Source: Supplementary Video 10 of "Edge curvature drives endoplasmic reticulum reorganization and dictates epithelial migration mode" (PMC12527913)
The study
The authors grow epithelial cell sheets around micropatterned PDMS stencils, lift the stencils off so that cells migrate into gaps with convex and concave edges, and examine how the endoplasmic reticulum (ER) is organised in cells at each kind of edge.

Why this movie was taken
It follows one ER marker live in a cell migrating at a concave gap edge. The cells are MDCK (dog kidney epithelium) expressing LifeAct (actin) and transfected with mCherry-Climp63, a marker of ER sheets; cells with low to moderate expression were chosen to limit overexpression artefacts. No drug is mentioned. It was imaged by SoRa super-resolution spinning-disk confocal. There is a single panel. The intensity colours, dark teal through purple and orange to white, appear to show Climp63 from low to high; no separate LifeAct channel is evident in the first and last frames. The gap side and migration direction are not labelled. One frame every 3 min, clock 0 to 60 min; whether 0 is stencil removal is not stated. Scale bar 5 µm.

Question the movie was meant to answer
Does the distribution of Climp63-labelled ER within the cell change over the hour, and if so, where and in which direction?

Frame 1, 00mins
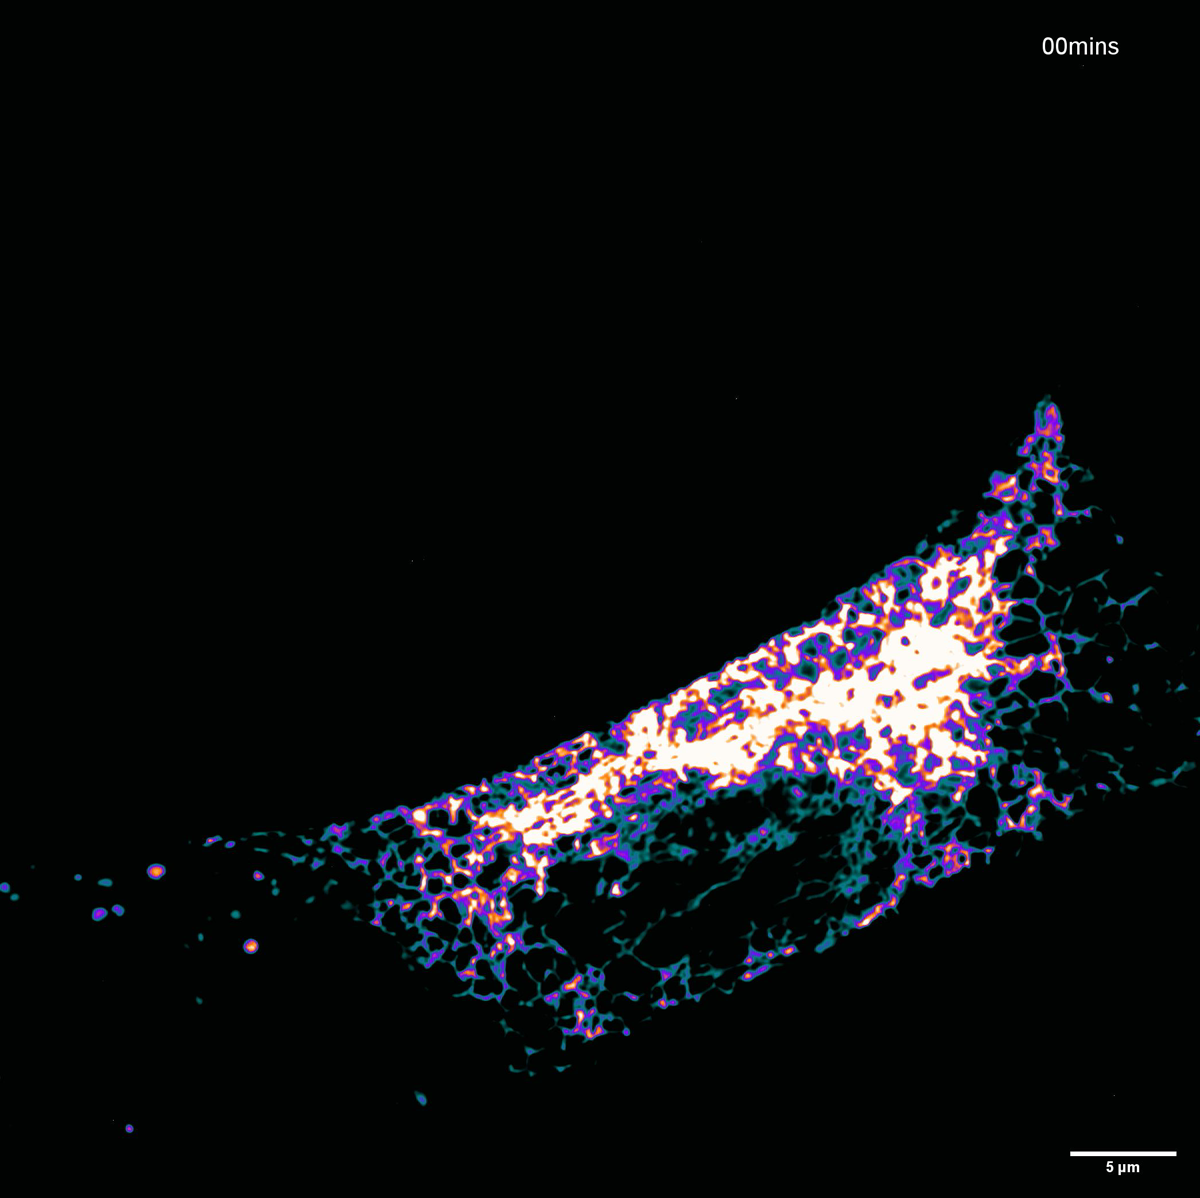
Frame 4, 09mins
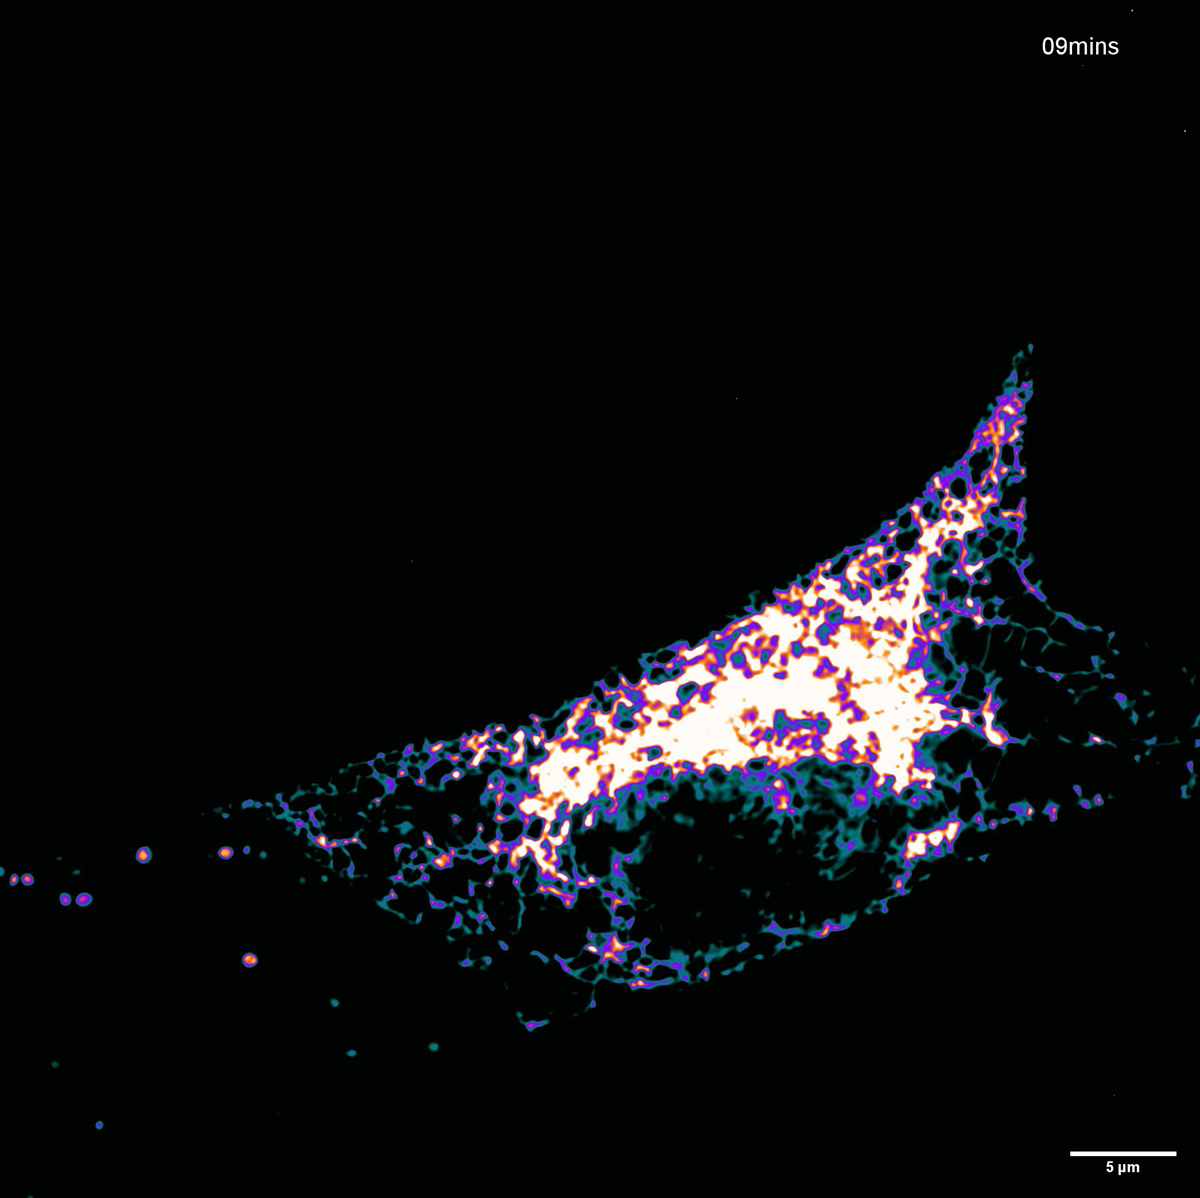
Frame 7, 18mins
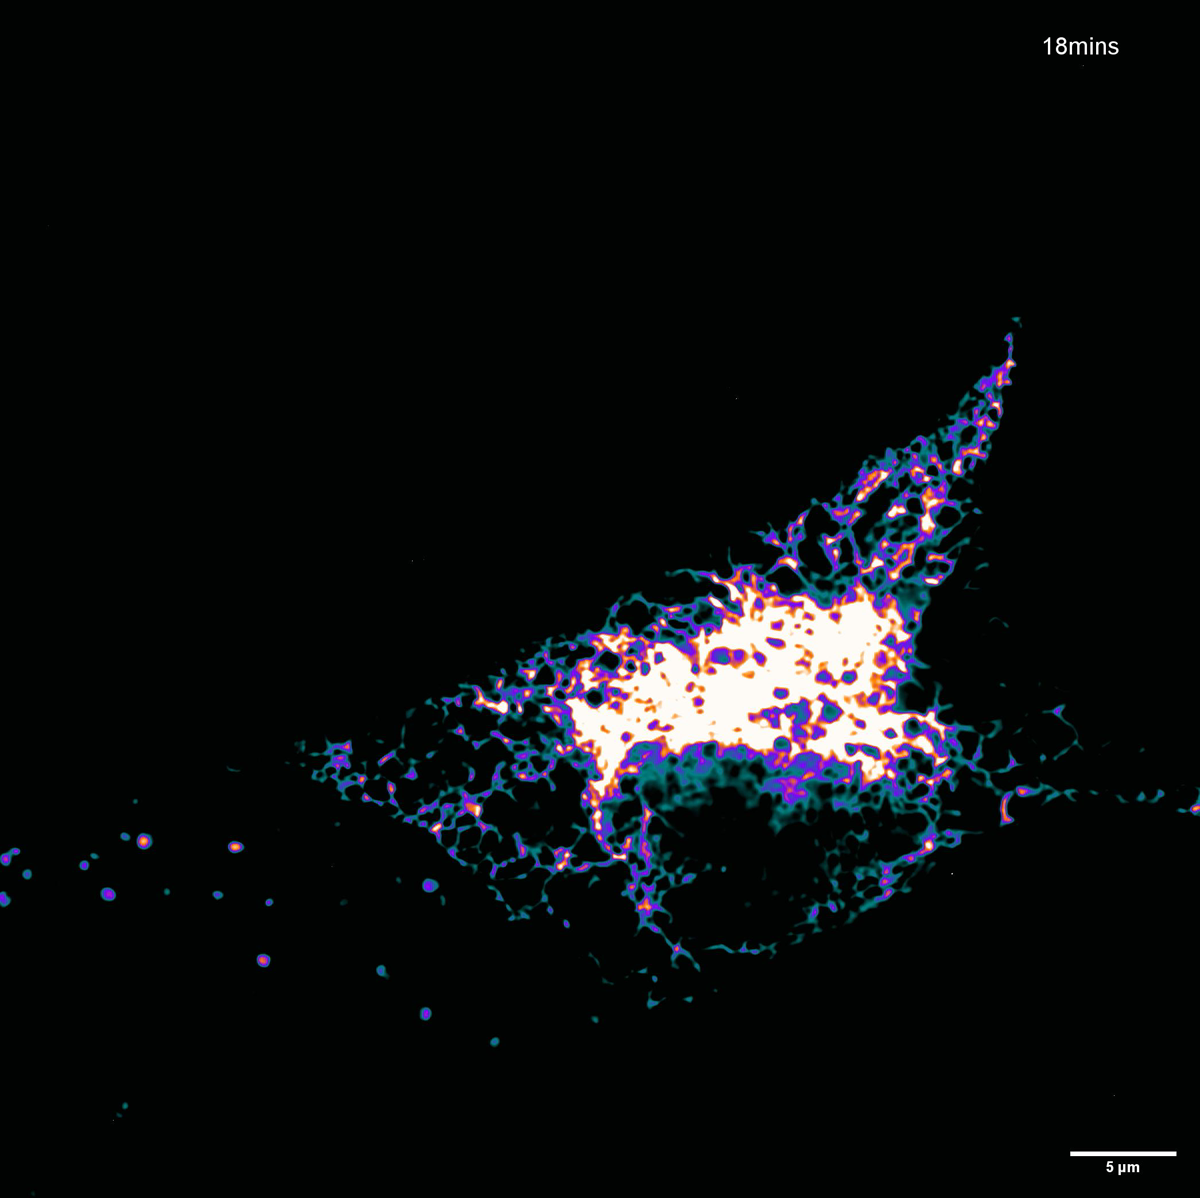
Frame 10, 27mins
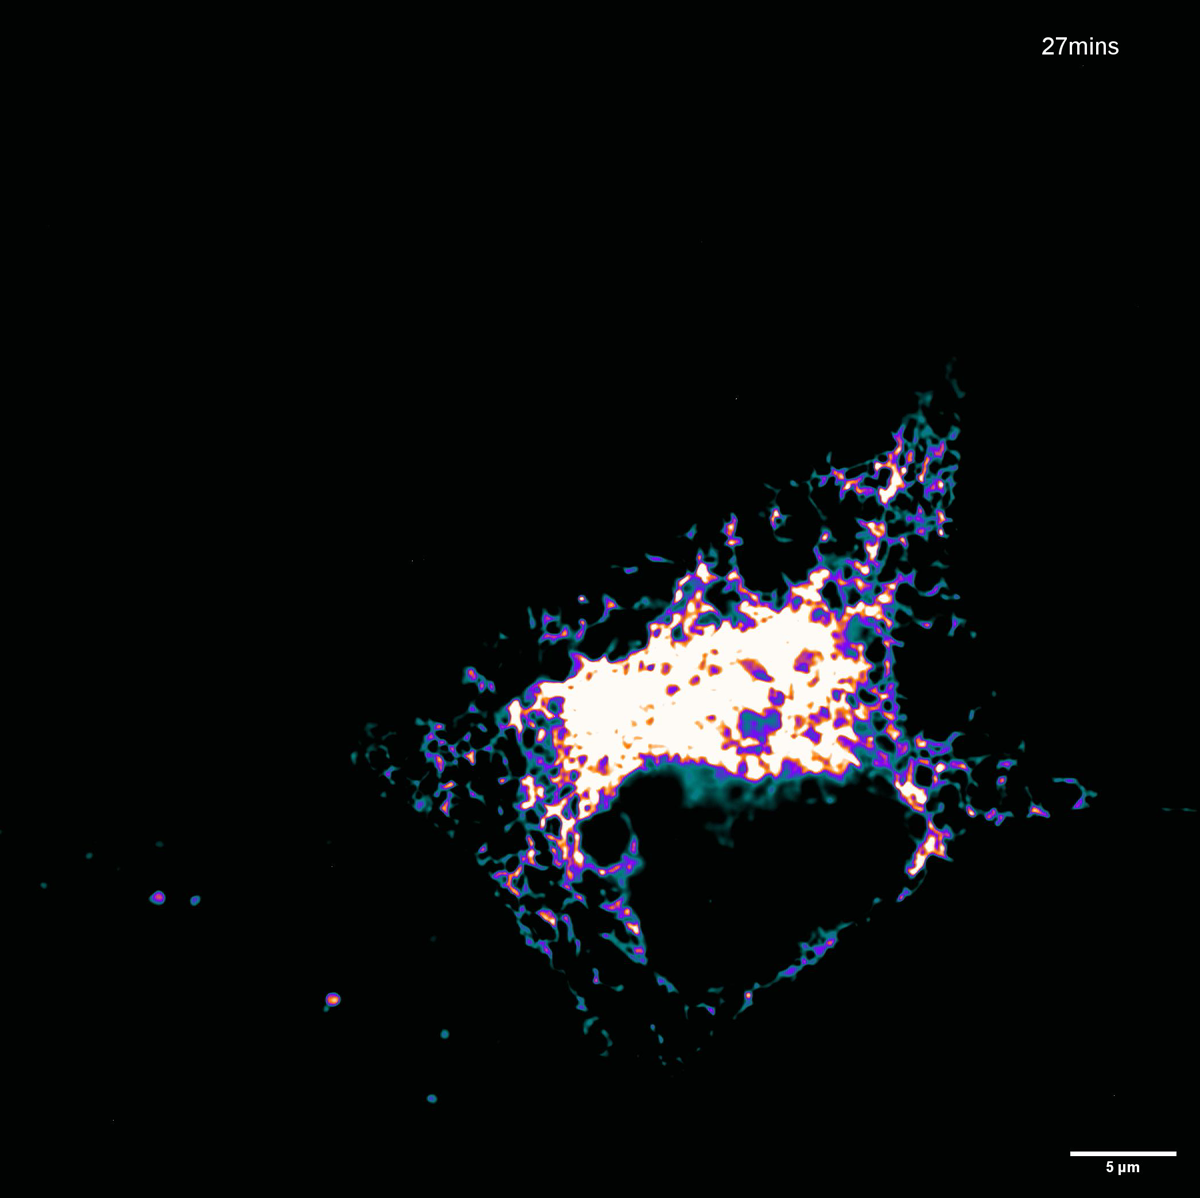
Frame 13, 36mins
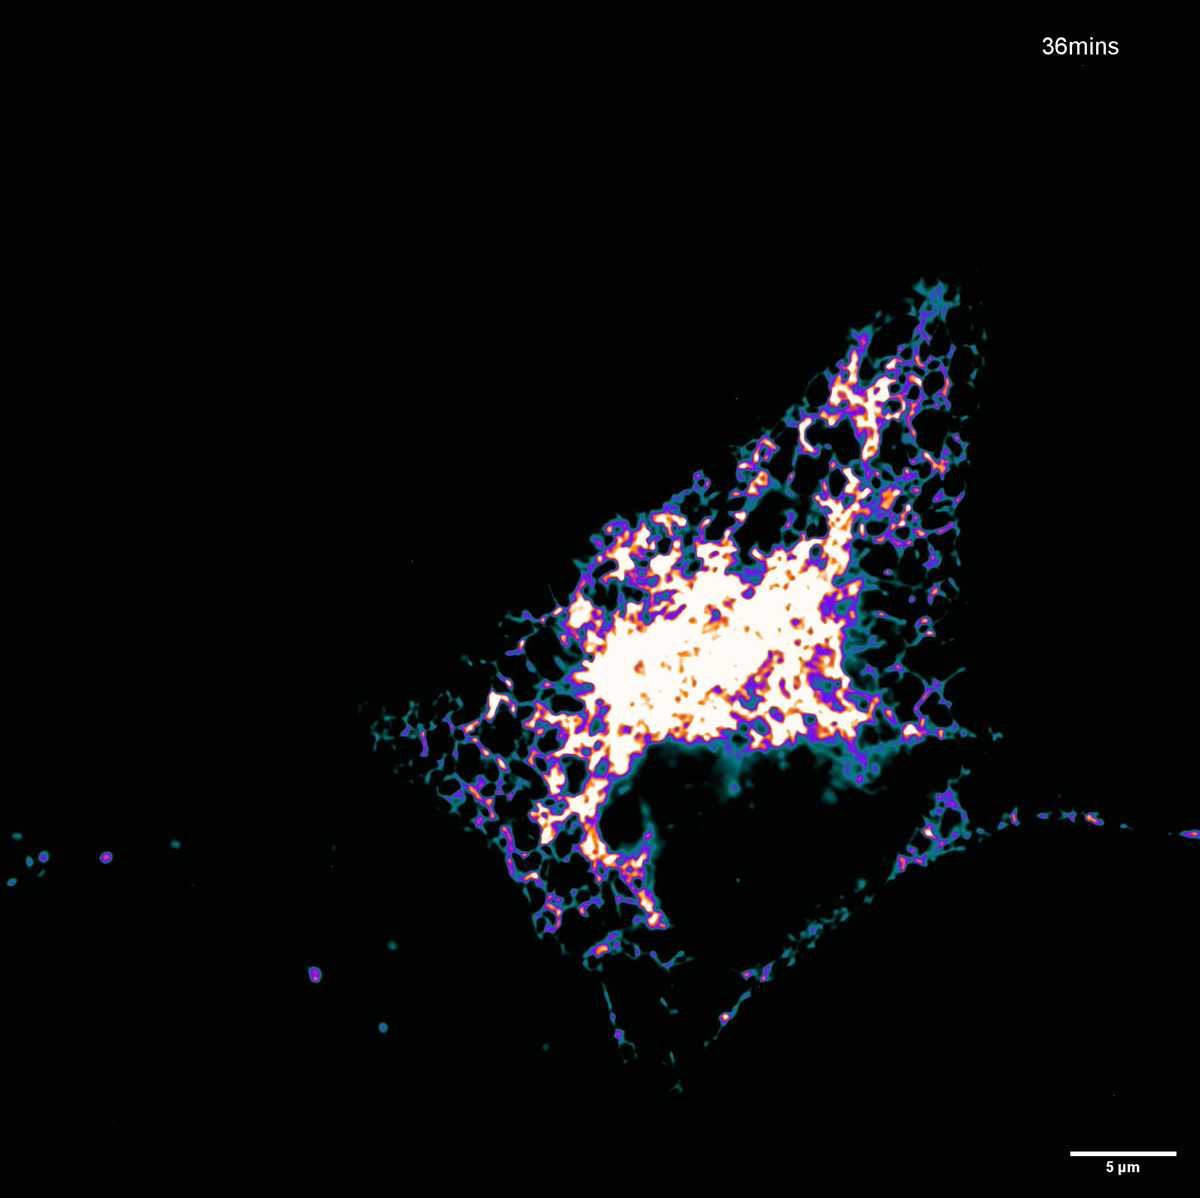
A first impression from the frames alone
One cell passes from a cable-like concave edge to a pointed front, and its ER axis changes with it. Seen: at 0 min the border is smooth and inward-curving, and dense ER runs parallel to it. By about 18–30 min the border is straighter and uneven, and sheets are compact at the nucleus. From 36 min the cell elongates into a lobe and the sheets extend along its length. Established: concave gap edges can carry contractile cables, whereas protrusive cells use lamellipodia. Inference: the movie may record a switch of edge mode, giving a within-cell test of whether ER follows local curvature and protrusion rather than the original stencil geometry. Reorientation comes after the smooth concave border is lost, which is suggestive but not causal.

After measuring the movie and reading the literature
ER swings round as the gap-edge cell reshapes
In one cell at the edge of an epithelial gap, the inward-curving edge straightens within about 24 minutes and the axis of the densest ER later swings by about 55 degrees together with the axis of the whole cell, but without an actin record nobody can tell from this movie whether the cell changed its way of moving.

The deciding test cannot be run: this file has no actin channel, so a change from cable-driven to crawling movement is untested. Timing gave no reliable order of cause, and 0 of 2 comparable movies repeat the sequence. What follows describes one cell.

A gap-edge cell can be pulled forward by a contractile actin bundle or crawl with a lamellipodium; the source paper links dense ER sheets to the first and tubules to the second. The first reader proposed that this cell passes from one to the other and that its ER turns as a result.

The shape change is seen. The gap-facing ER outline begins 2.3-3.7 um inside the line joining its ends and is straight by 18-24 min, depending on threshold. It is ragged around 24-30 min, partly because the network there is dim, then smooth and nearly straight. The pointed tip exists at 0 min and is lengthened, mainly after 30 min.

The ER change has two steps. Dense ER along the edge becomes a compact block by the nucleus: its share within 2 um of the border falls from 16-19% to 2-4% at 18 min and is 2-8% afterwards. Then its axis swings from about 20 to 75 degrees. End states agree across cut-offs; intermediate angles do not. The border turns too, leaving a relative swing of about 25-35 degrees.

The simplest account is that the whole cell reshapes and takes its ER along. The two axes stay within 15 degrees in 21 of 21 frames, though both come from the ER channel, so this is partly circular.

Actin is shown only at 0 min, in Fig. 2h: a thin line along this edge and what look like faint ruffles beyond it. The start may already be mixed.

Elsewhere, Video 8's dense ER moves outward behind a straight or inward edge, which favours the authors; Video 9's spreads into arms, and its apparent axis can also turn. Video 7's cell stays concave with an actin-lined edge.

The paper prints five of these frames and describes sheets advancing. They do advance in the image frame, and the share in the upper tip recovers from 2% to 15-18% late. Relative to the gap-facing border they become deeper, which that description leaves out. Reviewers asked whether ER flow was the cell body shifting, and for curvature over time.

This is a caution about a published example and a reason to replay its LifeAct channel, not evidence of a switch. Local Rac1 activation was already done for tubule fraction, not axis.

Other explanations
1. Switch from cable to protrusive edge with ER following local edge state (about 20%). For: concavity is lost as dense ER leaves the border, in line with the paper's sheet/tubule rule; local Rac1 activation raises the tubule fraction within 20 min. Against: no actin after 0 min; late border smooth and near straight, not clearly convex; possible protrusion already at 0 min; 0 of 2 repeats.

2. The authors' reading, anterograde advance of Climp63 sheets (about 15% as sole account). For: dense share in the top 10 um is 10% at 0 min, 2% at 18 min and 15-18% at 48-60 min, so sheets do enter the upper tip late (the 16-19% at 24-27 min reflects a dim tip); dense ER also moves outward in Video 8. Against: relative to the gap-facing border, depth rises and occupancy falls; dense centroid rises about 9 um while the apex rises about 13 um.

3. Focus, threshold or drift (about 5%). For: dim front at 24-30 min, saturation, threshold-dependent intermediate angles. Against: stable brightness, sharpness and end states.

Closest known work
Nearest, PMC12527913 (opened; source): same cell, sheets at concave and tubules at convex edges, and local Rac1 makes tubules. Left as new: one measured time course in 1 cell of border shape, dense-ER depth and ER axis, including that depth below the gap-facing border increases.

PMC4510701 (opened, passages): MDCK gap edges with curvature-dependent cable and lamellipodium, both present at the free edge; no ER in the passages read.

PMC9120458 (opened, passages): wound-edge fibroblasts gather perinuclear ER, Climp-63-dependent, on LPA polarisation. Resembles the compaction; other cell type and trigger.

PMC10482382 (abstract opening only): curvature selects cable or crawling; no ER seen there. PMC11236710 (abstract opening only): ER-PM contacts polarised in migrating cells. PMC6456019: not in the open collection, untested.

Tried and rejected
Lagged correlation of changes: no consistent lead; 0.61 at 12 min (axis against border shape) comes from few points beside values from -0.40 to 0.19. Parabola curvature: too noisy late. Dense axis in Videos 8 and 9: threshold-dependent, several arms; at one cut-off Video 9's axis goes from 68-101 to 162-173 deg, so a large apparent turn at a convex edge cannot be excluded. Border fit in those movies used a fixed direction and was not relied on. Nucleus from ER void: rough, unreliable at 42 and 60 min. LifeAct recovery: no separate channel seen in the file.

